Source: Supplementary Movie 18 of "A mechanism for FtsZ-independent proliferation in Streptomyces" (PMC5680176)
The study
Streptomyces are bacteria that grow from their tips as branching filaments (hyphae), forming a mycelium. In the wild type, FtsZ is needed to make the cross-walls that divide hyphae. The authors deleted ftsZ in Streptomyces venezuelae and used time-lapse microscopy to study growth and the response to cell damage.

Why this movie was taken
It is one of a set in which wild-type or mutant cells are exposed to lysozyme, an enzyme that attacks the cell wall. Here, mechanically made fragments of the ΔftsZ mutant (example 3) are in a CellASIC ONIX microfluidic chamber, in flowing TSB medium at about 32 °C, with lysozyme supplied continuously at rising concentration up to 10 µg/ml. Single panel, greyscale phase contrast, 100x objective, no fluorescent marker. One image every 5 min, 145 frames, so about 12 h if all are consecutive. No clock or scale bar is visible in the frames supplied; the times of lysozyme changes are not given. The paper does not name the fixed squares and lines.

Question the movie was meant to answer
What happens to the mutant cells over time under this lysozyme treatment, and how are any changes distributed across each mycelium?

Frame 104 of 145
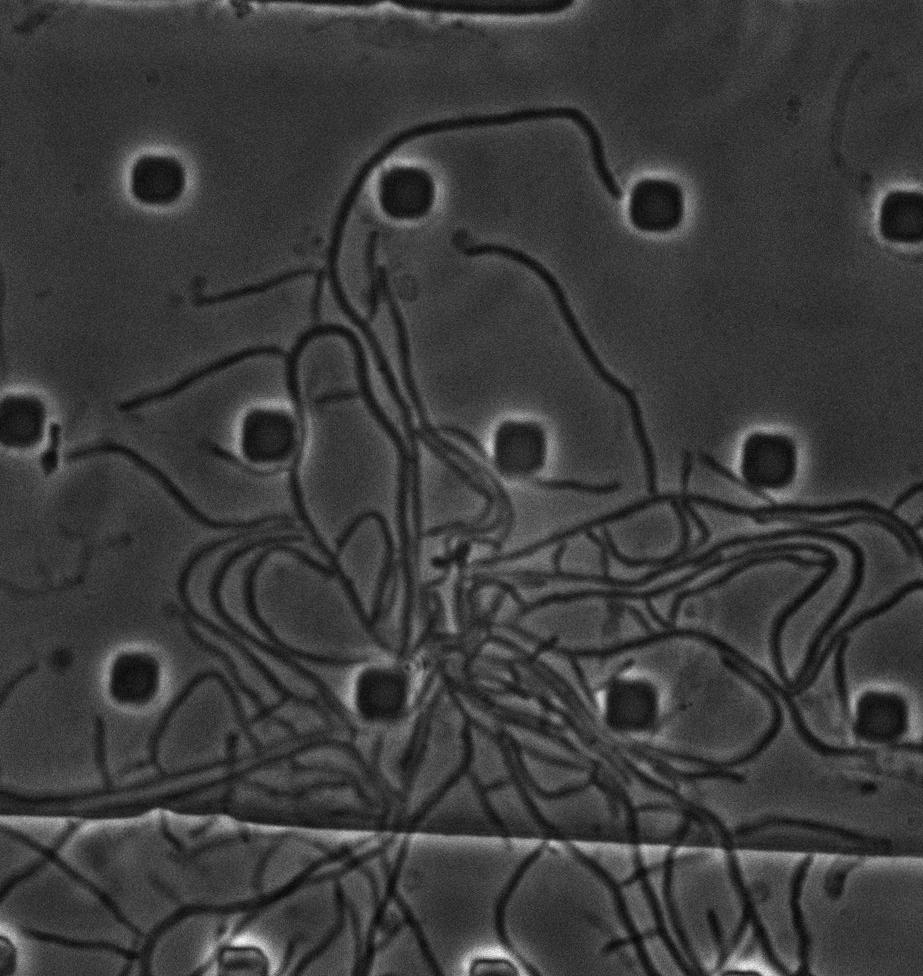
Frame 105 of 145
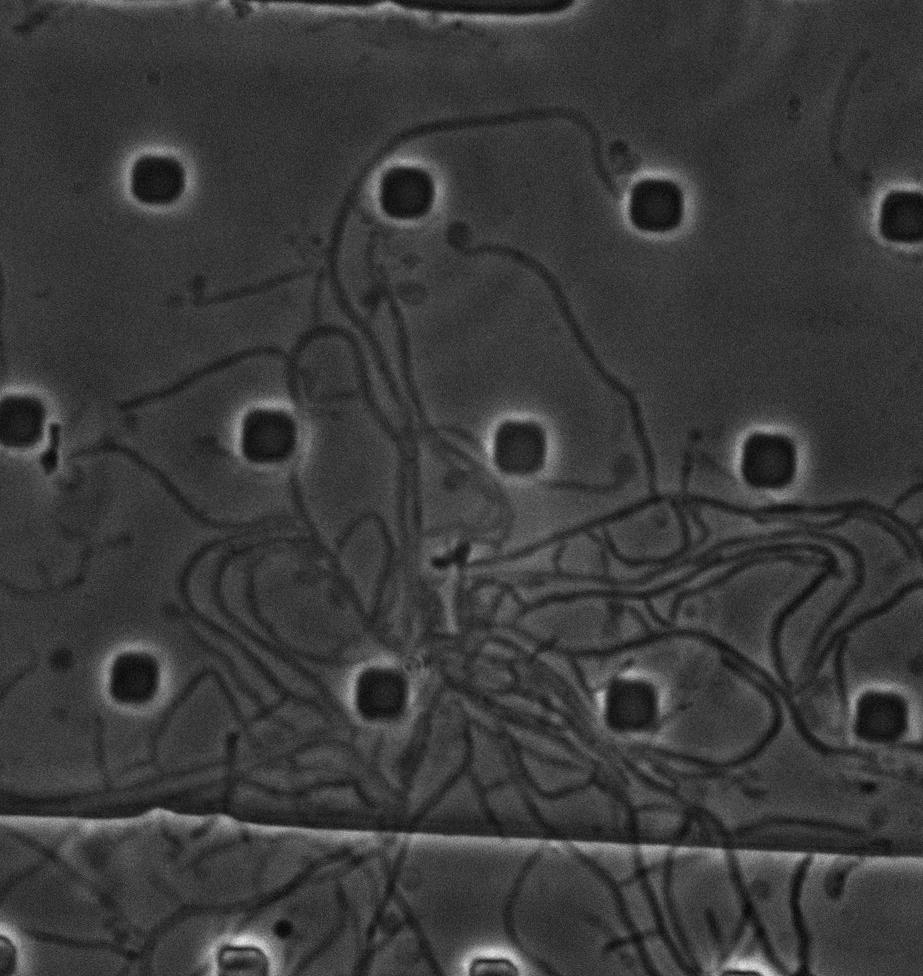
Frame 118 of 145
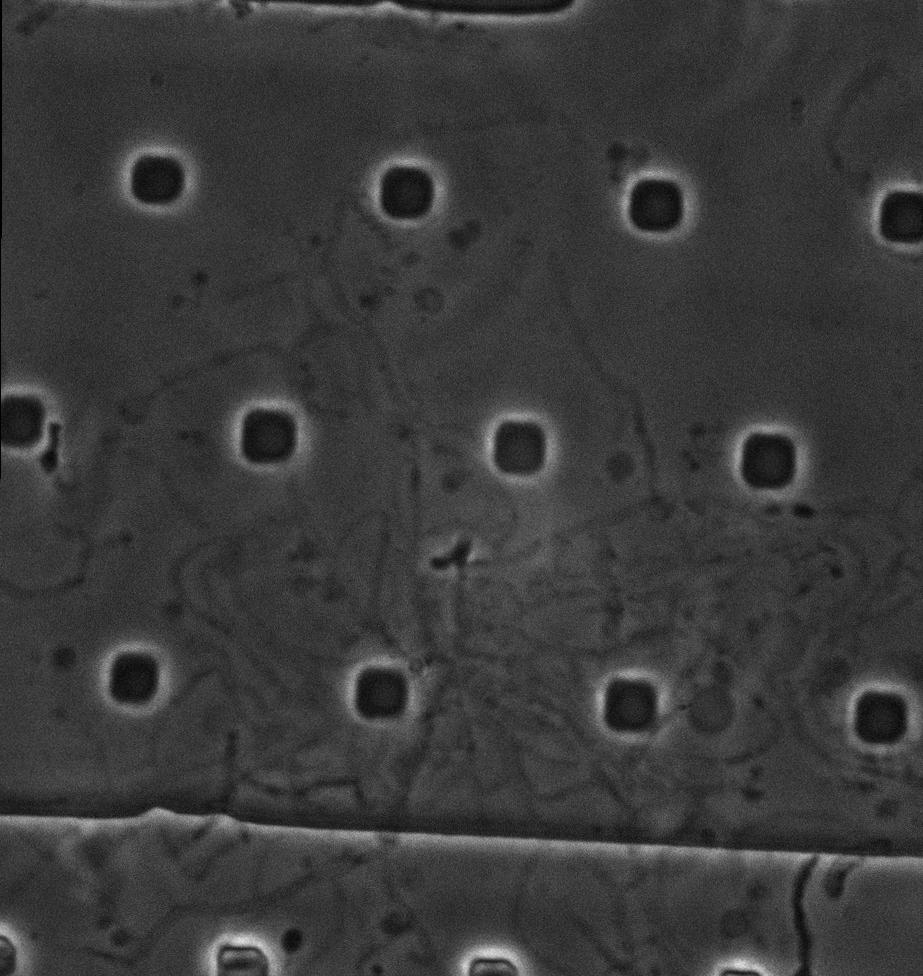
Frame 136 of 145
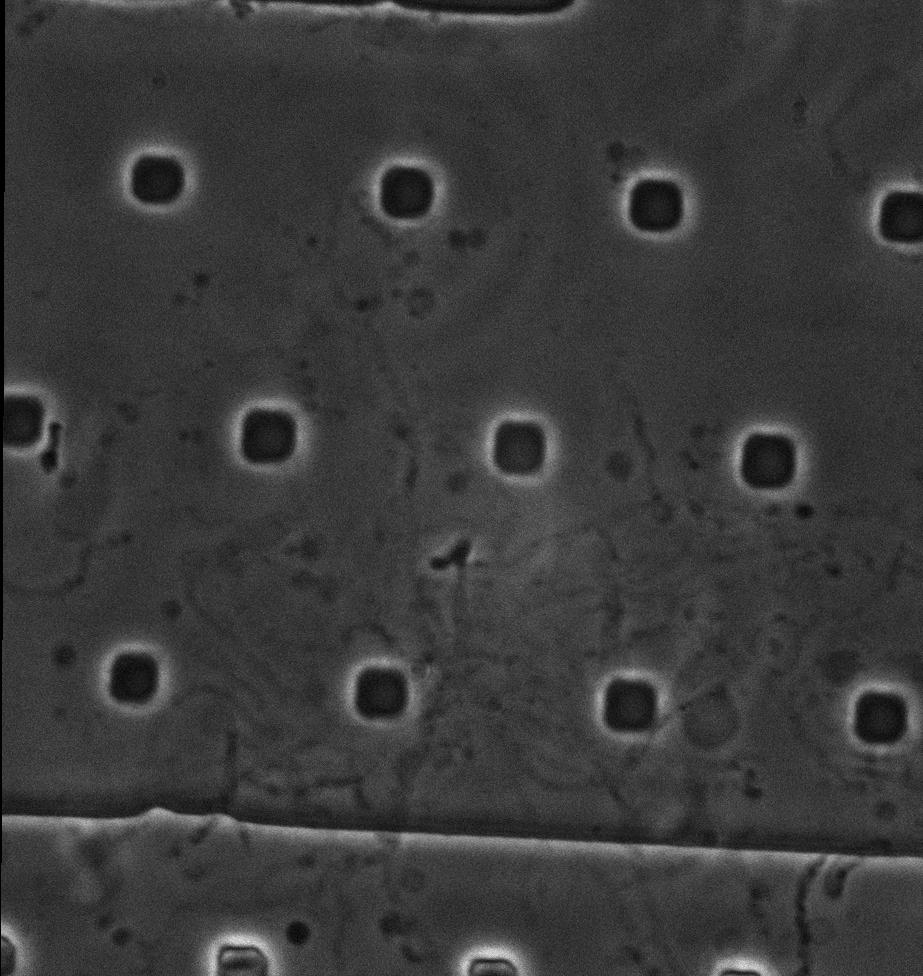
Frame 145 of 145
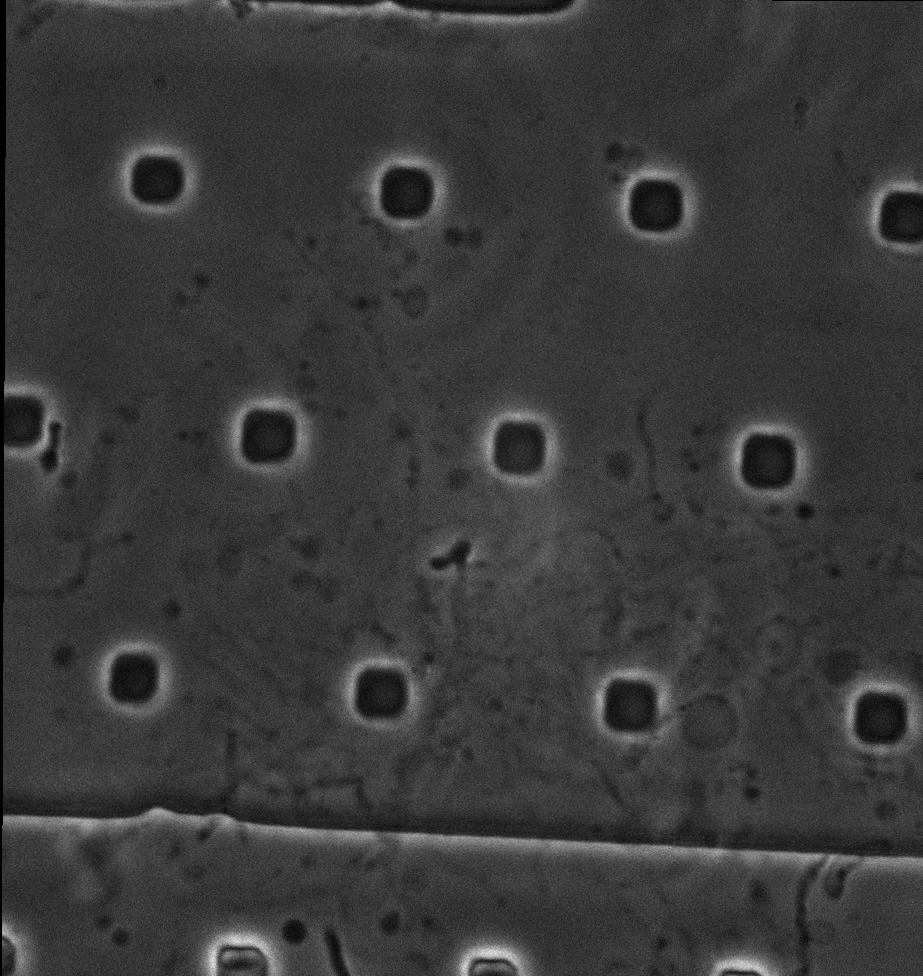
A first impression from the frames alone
A forked hyphal end keeps its contents for over three hours beside an emptied stem, in a strain without FtsZ. The forked end stays fully phase-dark from frame 105 to 145 while the stem directly below and almost all of the mycelium empty. A lasting border is not expected from one continuous tube, so a seal is likely. Cross-membranes are known to form without FtsZ in Streptomyces coelicolor (PMC4909990). Candidates are a pre-existing cross-membrane, a seal made during damage, a plug, or an old repaired break. This was the only parent end that barely grew, so the barrier may have existed hours before the collapse and limited its growth. The last point is inference.

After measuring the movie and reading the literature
A narrow-necked forked end outlasts the colony's collapse
In one film, when a Streptomyces mycelium lacking FtsZ burst under lysozyme, one 2-3 micrometre forked stump beside a branch kept its dark appearance for more than three hours, which fits the paper's own report that rare pieces survive near branch points, although whether the stump was sealed or alive was not tested.

What could not be tested comes first: a closed membrane, its age, and viability. This phase-contrast film has no marker for any of them, and its lysozyme is never washed out.

The observation itself is real, for 1 fork in 1 mycelium. The upper end of the original filament, with a short left stub, stays dark after the colony collapses at frames 104-106. Its contrast is 28.5 at frame 103 and 30.4 at frame 145, while the stem beneath fades to background. There are no repeated frames and little drift. It is not loading debris: its stub sprouted at frames 24-28 and lengthened until about frame 44-50.

From about frame 20 the filament has a narrow, pale waist just below the head and just above the first right branch. The fork slid 7-8 pixels by frame 105; allowing for that, the later border falls at this waist within a few pixels. This fits the source paper's proposal that thin branch sites favour resealing after lysis. Evidence against is that the stem below the waist was nearly as pale, that the waist was not resolved at frames 97-99, and that most branch junctions in the mycelium protected nothing. Sealing during collapse is therefore an inference, at about even odds.

The first reader's barrier hours before collapse is weakly supported. The stub stopped where it met a neighbouring hypha. It did not restart when the neighbour moved, which keeps the idea open, but no optical difference marks the head before collapse.

The fork is not unique. In this film one hypha stays dark for some frames before ejecting its contents, and one short piece rounds into a lasting dark body. In Movie 19, also 10 ug/ml, at least two arcs stay dark for 11 frames after collapse. Pulsed Movies 20 and 22 keep larger pieces, which regrow clearly in Movie 20. Higher-dose Movies 16 and 17 show no clear case on overview sheets. That is 3 of 5 movies for retained pieces, two of them selected by the authors to show survival, and 0 of 5 for a forked end with a neck seen beforehand.

The fork never grows, rounds or blebs in 200 minutes, so dead condensed material remains possible; an idle fragment also stayed dark for a long time before it blebbed.

The paper cites this movie as total lysis, yet Supplementary Fig. 5a shows the dark fork without comment. GFP-blocking cross-membranes are known in S. coelicolor (PMC4909990), but the source authors saw such structures only in dying hyphae. What is left as new is one unremarked example, under continuous lysozyme, of a kind the paper already reports.

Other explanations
1. Barrier closed before collapse, such as a cross-membrane, plug or scar (about 20%). For: the waist is old; the stub stopped at about frame 44-50 and did not restart after its neighbour moved off, while the right branch went from x=473 at frame 26 to 598 at frame 46. Against: the stub stopped where it met that neighbour; head not optically distinct before collapse (head 33 vs stem 27 at frames 97-99); the source paper saw no cross-walls or working cross-membranes in this strain. The stub growing after the waist appeared shows the head was active, not that it was connected. Not tested directly.
2. Dead or condensed material, or resistant old wall (about 25%). For: 200 min without growth, rounding or bleb under continuous lysozyme; at least one other idle fragment stays dark to about frame 118 and then blebs by frame 125. Against: the head made a branch at frames 24-50. Not excluded.
3. Optical artefact or debris on top (under 5%). Against: shape followed from frame 24 through collapse.
The first reader's claim that poor growth shows a barrier hours earlier is not supported; a blunt old end and contact arrest are enough.

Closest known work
Nearest: PMC5680176 (source, opened): same strain and chamber; rare dFtsZ pieces bounded by a tip and a branch site survive lysis, mostly under pulses. Left as new: one unremarked instance under continuous lysozyme, at a forked parental end, with a waist traceable about 7 h before collapse; no regrowth. PMC4909990 (opened at passages): cross-membranes in S. coelicolor, including its ftsZ mutant (368 in 77 hyphae, no cross-walls); photobleaching in an eGFP strain shows some block GFP. Differs: species, living hyphae, membrane dye, no lysis test. PMC4990651 (abstract only): subcompartments in young S. coelicolor hyphae. PMC8748795 (opened at passages): S. venezuelae sepX mutant without cross-walls shows frequent lysis; no retained-fork result in the passages read.

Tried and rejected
Earlier optical sign of isolation before frame 103: none beyond the waist. Stub growth as proof of an early barrier: rejected, because the stub stopped on contact. Drift, duplicate frames, brightness change: rejected. Loading debris: rejected, because the fork sprouted a branch. Dark-object census mixes pillars, debris and released bodies, so no total of sealed pieces is claimed. The 'prox debris' contrast in a check missed its object and was not used. Some tracker values in a check jumped to other hyphae (head top frames 96-103; right branch frames 38, 48; stub end before and after frame 44-74 contact) and were ignored. Movie 19's 'largest' area merges hyphae before collapse; only its persistence from frame 135 to 145 (1063 to 1028 px) is used.

